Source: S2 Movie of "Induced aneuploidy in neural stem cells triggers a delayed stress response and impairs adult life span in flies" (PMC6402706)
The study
The authors built a heat-shock-controlled genetic system to disturb cohesin, the ring complex that holds sister chromatids together, for a limited time in developing flies, and follow what happens to cells, tissues and adults. Heat shock (37°C, 45 min) drives TEV protease, which can cut a modified RAD21 cohesin subunit (RAD21-TEV); it also drives Gal4, which switches on a TEV-resistant wild-type RAD21.

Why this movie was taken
It is part of testing the system in the brain. It shows a whole brain lobe from a third-instar larva, dissected and filmed live after heat shock. The only marker is histone H2AvD-mRFP1 (grey), which labels chromatin in nuclei and mitotic chromosomes. Neuroblasts are the large, repeatedly dividing neural stem cells of the central brain. Single panel after an opening title card; one frame every 3 min, clock in minutes at top left, last frame 630 min. The delay between heat shock and clock zero, and the scale, are not given. Spinning-disc confocal; whether frames are projections is not stated.

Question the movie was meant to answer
How do chromosomes behave when neuroblasts across the lobe divide after the heat shock, and is each division of a cell alike?

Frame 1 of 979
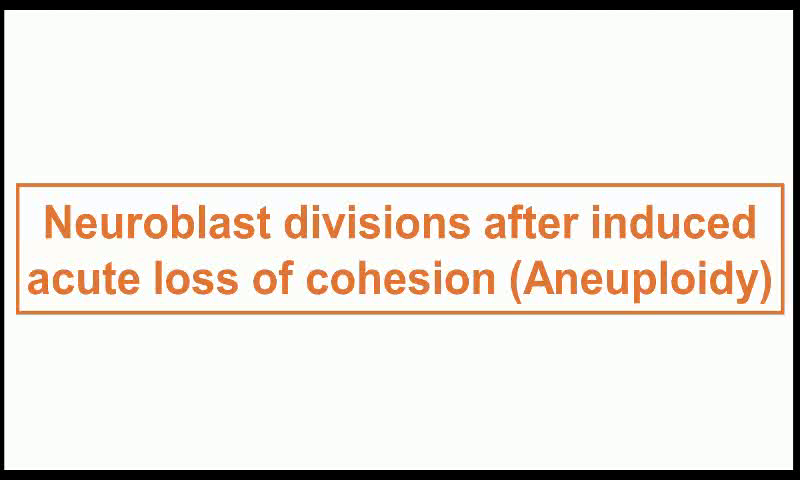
The system is the larval Drosophila brain lobe, where neuroblasts divide repeatedly and asymmetrically, each time renewing themselves and budding off a smaller daughter that goes on to make neurons or glia. In a normal division, cohesin rings hold replicated sister chromatids together until the kinetochores of each pair attach to opposite spindle poles. The tension this creates satisfies the spindle checkpoint; separase then cuts RAD21, and the sisters part in synchrony.

Here heat shock supplies TEV protease to open the rings early, while Gal4, from the same pulse, should bring in TEV-resistant RAD21 after a lag. Cohesion on already replicated chromosomes cannot simply be restored, because it is established during S phase, so rescue would be expected only in a later cycle. A cell entering mitosis with single chromatids should lack stable tension, hold the checkpoint on and shuffle chromatids between poles before exiting with unequal sets. H2AvD-mRFP1 will report chromatin in every nucleus, but not cohesin, spindles or cell membranes.

No cells are visible yet: the frame is a title card, which names the intended condition, acute cohesion loss and aneuploidy. Whether the neuroblasts show it, and whether successive divisions differ, remains to be seen.

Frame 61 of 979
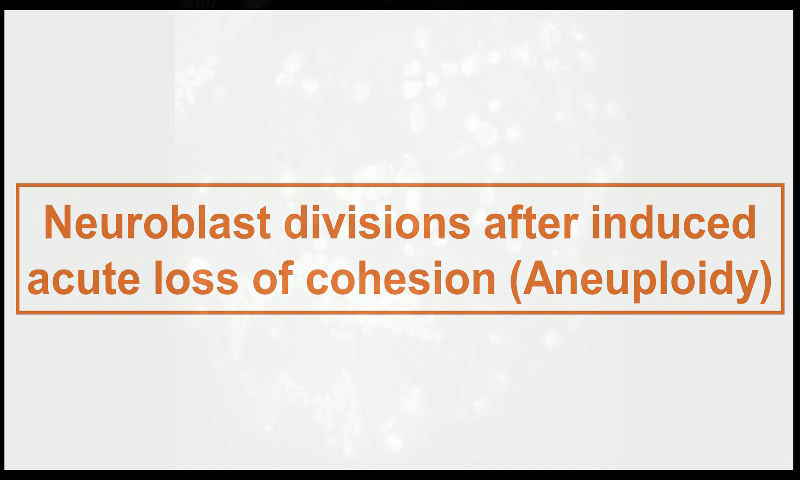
The lobe comes into view as a rounded tissue carrying many separate H2AvD-mRFP1 nuclei, some scattered and others in small clusters or short rows. Their gradual appearance is the title dissolving into the recording, not histone being made or chromatin condensing, and no biological time can be read from it.

The nuclei differ in brightness, as expected in a tissue that mixes cell types, cycle stages and depths. The marker is in every nucleus, so a bright spot could be a condensed mitotic figure, a small compact nucleus of a neuron or ganglion mother cell, or simply a nucleus nearer the focus. Neuroblasts should be recognisable by their large interphase nuclei and, once they enter mitosis, by their large chromosome masses, but the overlay hides too much to pick them out. No division, and no sign of whether sister chromatids are still paired, can be judged yet.

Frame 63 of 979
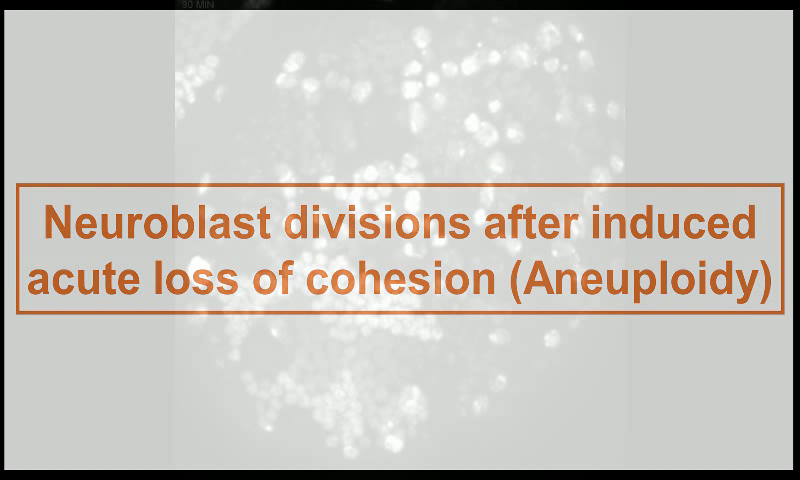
The lobe now shows two kinds of neighbourhood, which fits a tissue where a few stem cells feed many smaller progeny. In one part, large H2AvD-mRFP1 nuclei lie well apart, some with smaller nuclei beside them. Elsewhere, small, dimmer nuclei are packed into dense patches. The packed ones are probably ganglion mother cells and young neurons or optic-lobe cells. The scattered bright ones could be glia or neuroblasts, and size alone does not decide, because glia in larval brains can also have large nuclei, while a neuroblast's interphase chromatin is spread thin and may look dim. There is no lineage marker.

A few large nuclei have uneven, partly darker interiors, which could be an interphase nucleolus or chromatin starting to condense. No chromosome arms, metaphase plate or separating sets can be made out, so cohesion cannot be judged. The recording's clock is already running behind the fading title, too faint to read safely. The brightening is still the dissolve, so no division or chromatin change can be claimed over this interval.

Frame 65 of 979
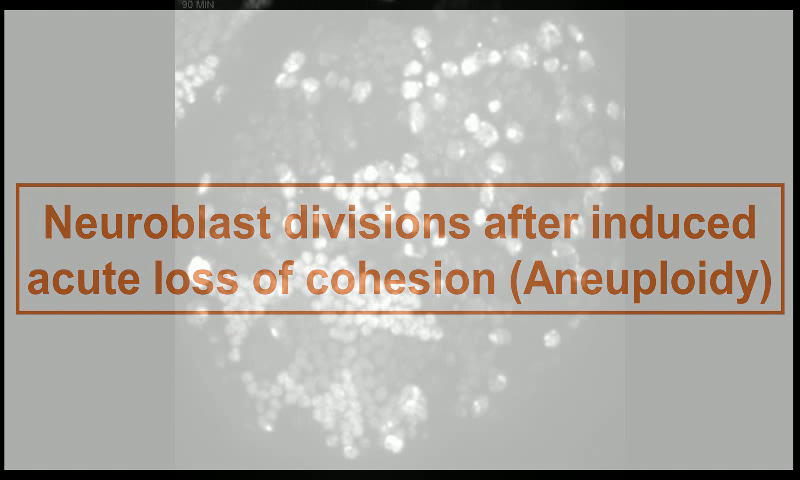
The lobe has not visibly changed: the same nuclei keep their places and shapes, and their clearer outlines come only from the fading title. No division or loss of sister-chromatid pairing can be claimed.

The recording's clock is now legible at 90 min, so neuroblasts are first seen well after clock zero. If zero is near the heat shock, which is not stated, TEV could already have been made and cut RAD21. Larval neuroblasts in other work cycle in roughly one to two hours, so some may have divided before filming, and the first mitosis seen in a cell need not be its first after the shock.

One small, compact, elongated H2AvD-mRFP1 body stands apart at the margin of a packed cluster. It could be a metaphase plate seen edge-on or the condensed chromatin of a dying cell. Only its later behaviour, splitting in two or persisting and fragmenting, would separate these.

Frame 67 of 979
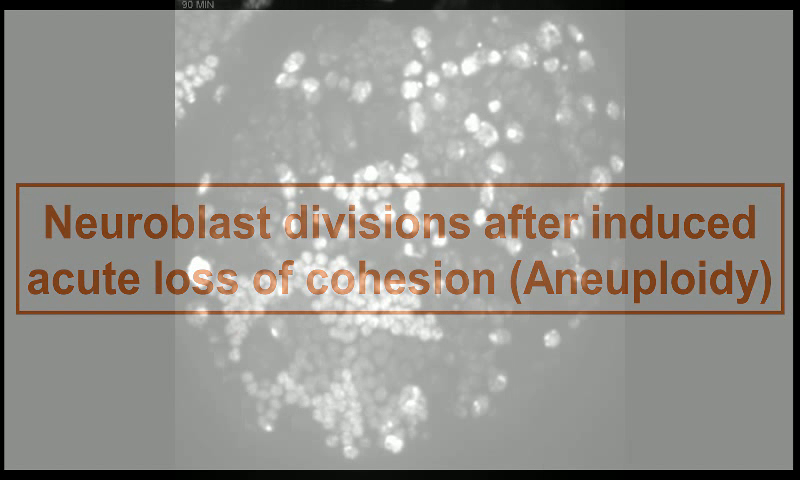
The lobe has not visibly changed, and none should be expected: the clock still reads 90 min, so this is probably the same recorded time point showing more clearly as the title fades. The neuroblasts have had no measurable time to condense, align or separate chromosomes. The small elongated H2AvD-mRFP1 body beside the packed cluster keeps its shape and place, but that cannot count as persistence, so metaphase plate and dying cell both remain possible.

The packed region does show more of its make-up. Small, bright, rounded nuclei form chains and clumps around patches of broader, dimmer nuclei. These may be different cell types, or the same kinds of cell lying deeper and out of focus. Their mostly smooth, rounded outlines suggest interphase, as expected in a tissue where only a minority of cells are in mitosis at once. Sister-chromatid cohesion still cannot be judged.

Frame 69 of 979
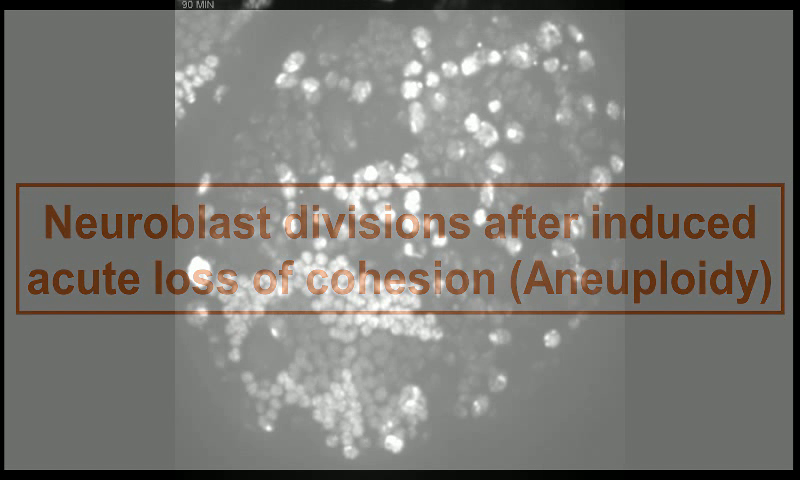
The lobe has not visibly changed. The clock still reads 90 min and every nucleus keeps its place and shape, so this is the same moment of the neuroblast cycle, and sister-chromatid cohesion remains untested.

The clearing title does show more of two cells. The small elongated H2AvD-mRFP1 body beside the packed cluster has a faint rounded haze next to it. This could be unbound histone in a mitotic cell's cytoplasm, or simply an out-of-focus nucleus, so it does not settle metaphase plate against dying cell. Near the lobe's lower margin, a large bright nucleus, which could belong to a glial cell or a neuroblast, has a brighter curved band within dimmer chromatin. That could be chromosomes condensing for mitosis, chromatin around a nucleolus, or two overlapping nuclei. If it is condensing, compact chromosomes should appear within the next few 3-min time points.

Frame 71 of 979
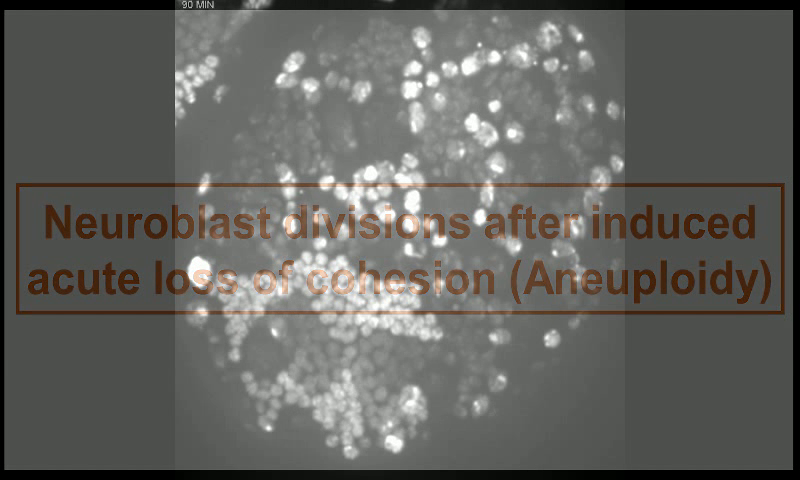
The lobe has not changed: the clock still reads 90 min and every nucleus keeps its place and outline, so no neuroblast has moved on in its cycle, and the state of sister-chromatid cohesion remains unknown.

The fading title does make one more candidate worth following. At the margin on the side I call lateral (the lobe's orientation is not given, so lateral and medial are only working names), a body far brighter in H2AvD-mRFP1 than its neighbours, and larger than the packed nuclei beside it, shows no internal texture. It could be a neuroblast with condensed mitotic chromosomes, a dying cell with collapsed chromatin, a large glial nucleus, or several nuclei overlapping, and its saturated signal would hide chromosome arms or loose chromatids. Nearby, a rounded area almost free of nuclear signal interrupts the packed cells. It may be the cytoplasm of large cells, nerve-fibre tissue or nuclei out of focus, since the marker shows only chromatin. It should not be read as cell loss caused by the heat shock.

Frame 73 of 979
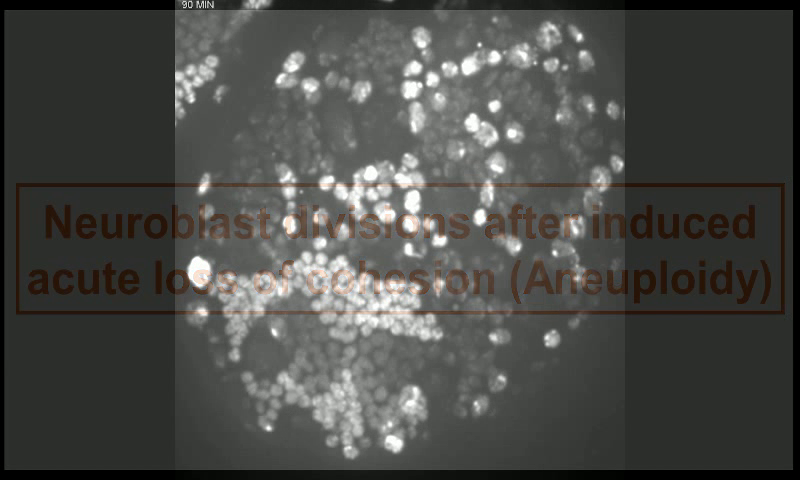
The lobe has not visibly changed. The clock still reads 90 min and every nucleus keeps its place and shape, so no neuroblast has advanced in its cycle and sister-chromatid cohesion remains untested.

The thinning title does show chromatin texture better in the scattered large nuclei, which may be glia or neuroblasts. Several hold one or a few bright H2AvD-mRFP1 patches within dimmer chromatin. In fly cells, pericentromeric heterochromatin often gathers into such a compact interphase focus, so these patches need not be condensing chromosomes or loose chromatids. A small overlapping nucleus could look similar.

The small elongated body by the packed cluster lies at the edge of its rounded haze rather than across its middle. That fits a centred metaphase plate less well and makes a condensed fragment or a neighbouring cell somewhat more likely, but a single time point cannot decide.

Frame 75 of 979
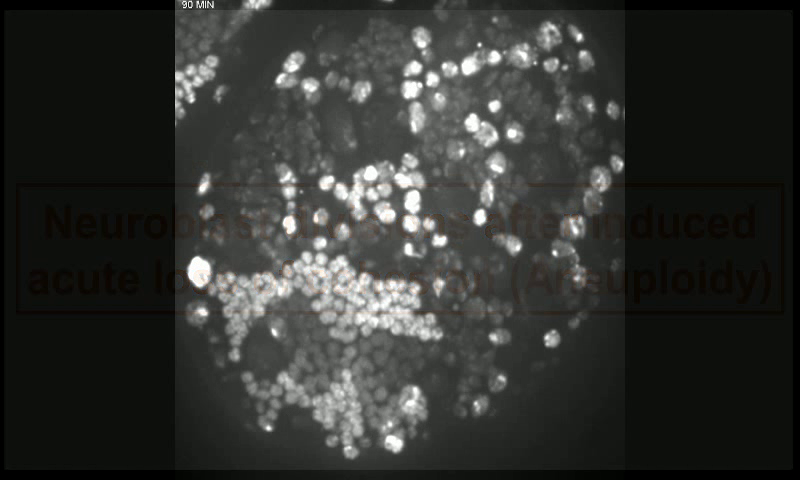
The lobe has not visibly changed. The clock still reads 90 min and every nucleus keeps its place and shape, so no neuroblast has advanced in its cycle and sister-chromatid cohesion remains untested.

With the title almost gone, the packed small nuclei prove strikingly alike in size and H2AvD-mRFP1 brightness, with rounded outlines and no obvious chromosome plates. That fits a population mostly in interphase or already out of the cycle, probably young neurons or optic-lobe cells. Such cells would reveal little about cohesin loss here, because failed sister pairing becomes visible only when a cell condenses its chromosomes for mitosis. The large nuclei are the ones to follow. They include broad, dim ones lying in dark spaces, such as an oval nucleus near the upper lateral margin, whose thinly spread chromatin would suit a neuroblast. A brighter nucleus at the lateral margin, just below the very bright body, has a single bright patch set to one side of dim chromatin, which fits an interphase heterochromatin focus better than a full set of condensed chromosomes, though an overlapping small nucleus could look the same.

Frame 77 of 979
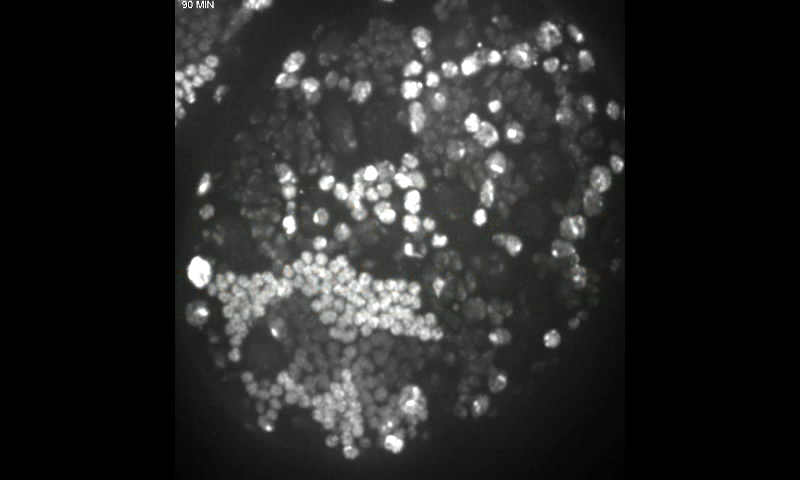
The lobe has not visibly changed. The title is gone but the clock still reads 90 min and every nucleus keeps its place, so this unobstructed view is a baseline for later divisions, not a step in the cell cycle.

The clear view sorts the large nuclei into two kinds. Bright, textured ones are scattered around the margin and in chains. These may be glia, which have large nuclei in larval brains and are often polyploid at the surface, so the very bright body at the lateral margin and the large coarse nucleus near the lower margin could both be glial. The second kind are broad, dim, smooth nuclei in dark spaces between the bright ones, as expected of interphase neuroblasts with chromatin spread through a large nucleus. Some dim areas could still be neuropil or deeper cells. Entering mitosis will be the better test of identity.

The elongated body beside the packed cluster now looks like a bright patch at the rim of a dim nucleus, favouring heterochromatin or an overlapping fragment over a metaphase plate. Cohesion remains untested.

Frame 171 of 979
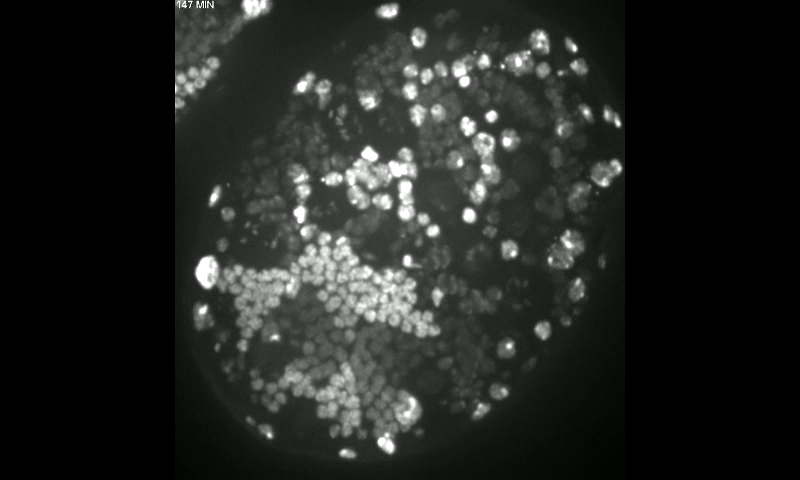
Neuroblasts are now going through mitosis, and in these first filmed divisions their chromatids lie scattered through the cell. At the lower medial edge of the packed cluster, one has condensed H2AvD-mRFP1 chromatin by 96 min and holds it as shifting pieces, with no lasting plate, until 123 min. It then leaves mitosis with two sets, and a large dim nucleus and a small bright one stand apart by 132 min. Beside the central cluster, another has lost its nuclear outline by about 120 min and is still in pieces at 147 min. The upper lateral cell's dim oval nucleus turns grainy at 129–135 min and resolves into pieces from 138 min. Two more, toward the lateral margin and on the medial side, have been scattered since about 132–135 min. The broad dim nuclei are thus confirmed as neuroblasts.

Unperturbed larval neuroblasts reach anaphase 6–8 min after nuclear envelope breakdown (PMC4660207, PMC4660220), so the roughly 30 min of the finished mitosis is a real delay. TEV cleavage of RAD21 probably freed the sisters and kept the checkpoint on. The daughters' unequal nuclear sizes are normal for a neuroblast and do not show unequal chromosome sets.

The very bright lateral body persists for 57 min, arguing against normal mitosis there; the packed small nuclei remain interphase-like.

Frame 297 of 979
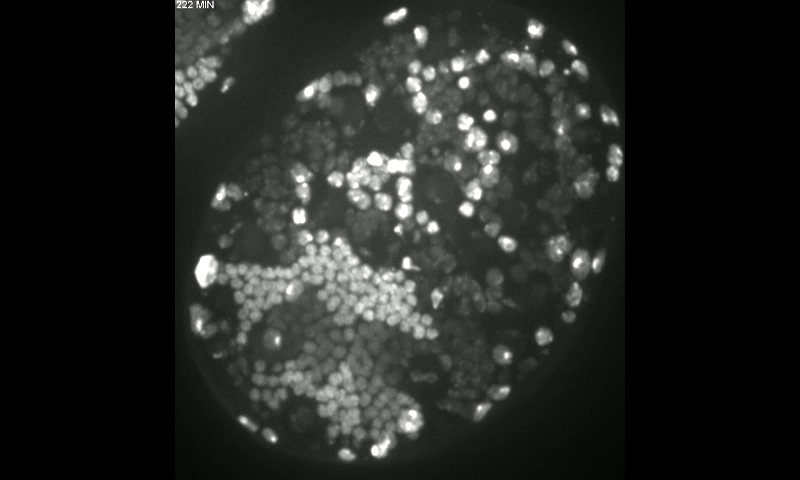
The affected neuroblasts leave mitosis one after another, each with its scattered chromatids first drawn into two groups. In the upper cell the H2AvD-mRFP1 pieces sort into two facing rows by 156–162 min, form two compact masses far apart at 165 min, and one rebuilds a large, smooth nucleus from 168 min. The lateral cell exits at about 159 min, a medial one at 159–162 min, and the cell beside the central cluster at 165 min. These mitoses lasted about 25–45 min. In fly embryos with cleaved RAD21, sisters disjoin too early, mostly to opposite poles, and chromatids later move between poles before exit (PMC2258333). The two groups here could arise that way, so the sets may be unequal without being random, but chromatids cannot be counted.

Entry is not synchronous. Two more medial neuroblasts start later and show dispersed pieces, one from 153 to 189 min, the other from about 168 to 183 min, before both return to interphase.

At 222 min the lower medial cell, scattered at 96–123 min, is in its second filmed mitosis. From a grainy nucleus at 219 min it has gone straight to a compact bar, as expected if RAD21 made after the shock let newly replicated sisters pair.

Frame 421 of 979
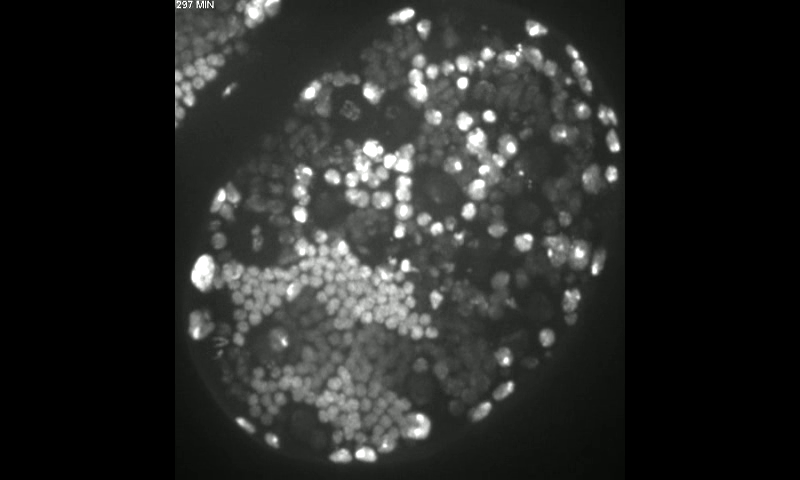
Neuroblasts are in their second filmed mitosis, and most now align their chromosomes and part them cleanly. The lower medial cell keeps its H2AvD-mRFP1 bar at 225 min and has two compact sets at opposite sides by 231 min. One swells into the large neuroblast nucleus while the other stays a small, bright daughter. It took about 10 min, against about 30 min in its first. Three more repeat this: a medial cell has a plate at 282 min and two sets at 285 min, another a rosette at 273–276 min and two sets at 279 min, and the cell beside the central cluster a compact group at 276–279 min and a nucleus by 285 min. At 297 min the upper cell holds a tight rosette and the lateral cell a narrow column.

Plates, synchronous parting and near-normal timing fit sisters held by TEV-resistant RAD21 until bipolar attachment satisfies the checkpoint, although RAD21 is not seen and chromosome number is not shown.

One cell lags. A large lower-lateral neuroblast, in interphase until about 219 min, enters mitosis then, and its chromatids spread into separate pieces and two loose groups before exit at 246 min, like the first divisions elsewhere.

Tiny bright points appear in the medial half from about 273 min. They could be fragments of dying cells or stray chromatin, and their origin is unseen.

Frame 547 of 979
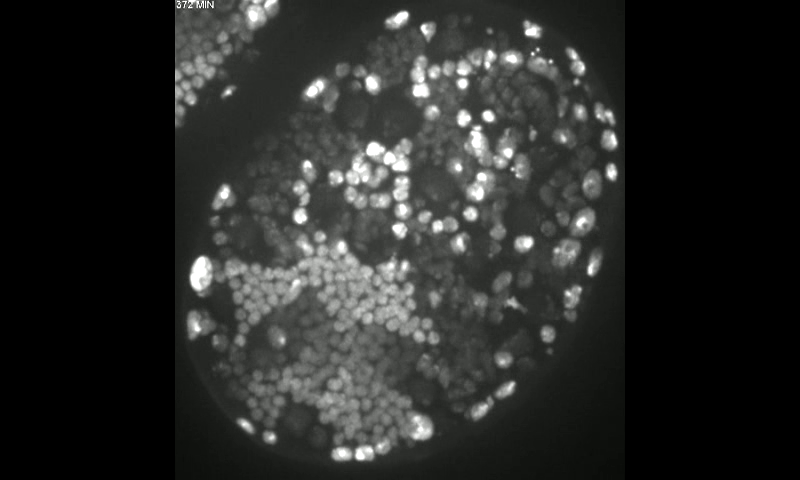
The upper and lateral neuroblasts finish their second filmed mitosis quickly and return to interphase. The upper cell's rosette becomes one compact mass at 300 min and a small round nucleus at 303 min, so it spends about 9 min between losing its nuclear outline (about 291 min) and exit, against about 27 min in its first. The lateral cell's column is still a plate-like bar at 300 min. By 303 min two parallel H2AvD-mRFP1 bars lie apart, a synchronous anaphase, and the neuroblast's nucleus is re-forming by 306–309 min. Its mitosis took about 12 min, again against roughly 27 min. Unperturbed neuroblasts need 6–8 min to reach anaphase (PMC4660207, PMC4660220). Restored sister pairing, satisfying the checkpoint promptly, is the simplest explanation.

Both cells' first mitosis had left the chromatids dispersed, so the earlier errors did not stop them cycling. Aneuploidy could persist even with cohesion repaired. At the times compared from about 310 to 372 min the followed neuroblasts have smooth, dim interphase nuclei.

The tiny bright H2AvD-mRFP1 points keep changing position medially, and a branched bright body persists near the packed cluster. Both may be dying-cell chromatin, perhaps engulfed by glia, but no death is seen.

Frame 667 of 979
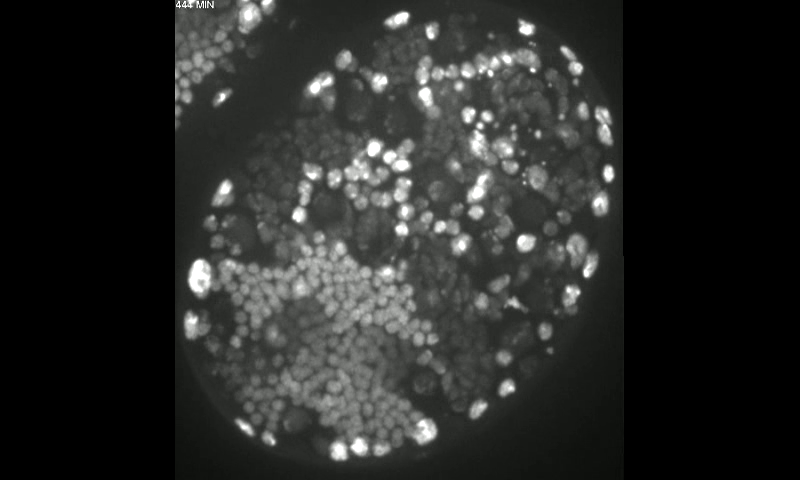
Most neuroblasts are in interphase, but one completes a further mitosis. The medial cell that formed a plate at 282 min turns grainy at 390–396 min, holds its H2AvD-mRFP1 chromatin in a narrow plate at 402–405 min and has a small compact nucleus by 411 min. This is its third filmed division, about two hours after the second, and a plate with exit after about 12 min again fits paired sisters.

The upper cell still has a smooth nucleus at 444 min. Its interphase is already longer (about 145 min) than the one between its first two mitoses (about 126 min). Cycling may be slowing through aneuploid stress or time in culture.

The dim nucleus medial to the bright central cluster shows no condensation or plate at any time point. A textured, brighter nucleus gradually comes into view over it from about 411 min, probably a glial cell moving or changing depth, so this is not a nucleus rebuilt after mitosis.

From about 420 min, tiny H2AvD-mRFP1 points gather around one textured nucleus on the medial side, and compact bright bodies become more numerous nearby. A glial cell or other phagocyte collecting fragments of dead cells is a likely explanation. Whether those cells were aneuploid, or dying from culture or light, cannot be told.

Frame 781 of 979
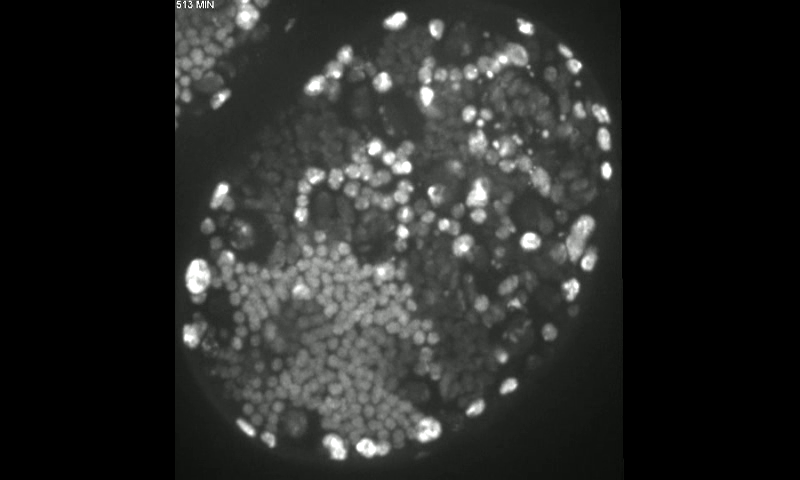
Several neuroblasts reach their third filmed mitosis within about 45 min, and all the ones followed form compact figures and leave. The lower medial cell has a plate from 450 to 459 min, two H2AvD-mRFP1 sets parting at 462 min and a re-forming nucleus by 468 min. A medial cell shows a plate at 471–474 min and two sets at 477 min. The upper cell condenses, holds a rosette at 474–480 min and is a small nucleus by 486 min. The cell beside the central cluster keeps its chromosomes in a compact ring until 486 min and exits at 489 min.

These plates and anaphases fit TEV-resistant RAD21 holding sisters together. They do not show a correct chromosome number, because repaired cohesion cannot replace lost chromosomes. These mitoses last about 12–21 min, mostly longer than the 9–12 min of the second round, and follow the second by about three to four hours. Surplus or missing chromosomes could slow alignment, but so could hours of culture and light.

By 513 min the lateral neuroblast is condensing within a still rounded nucleus, so this is prophase. A lower medial group of bright pieces lies inside a rounded dim nucleus and hardly changes from 495 to 513 min, which suggests chromatin clumps in an interphase or dying cell, not scattered chromatids.

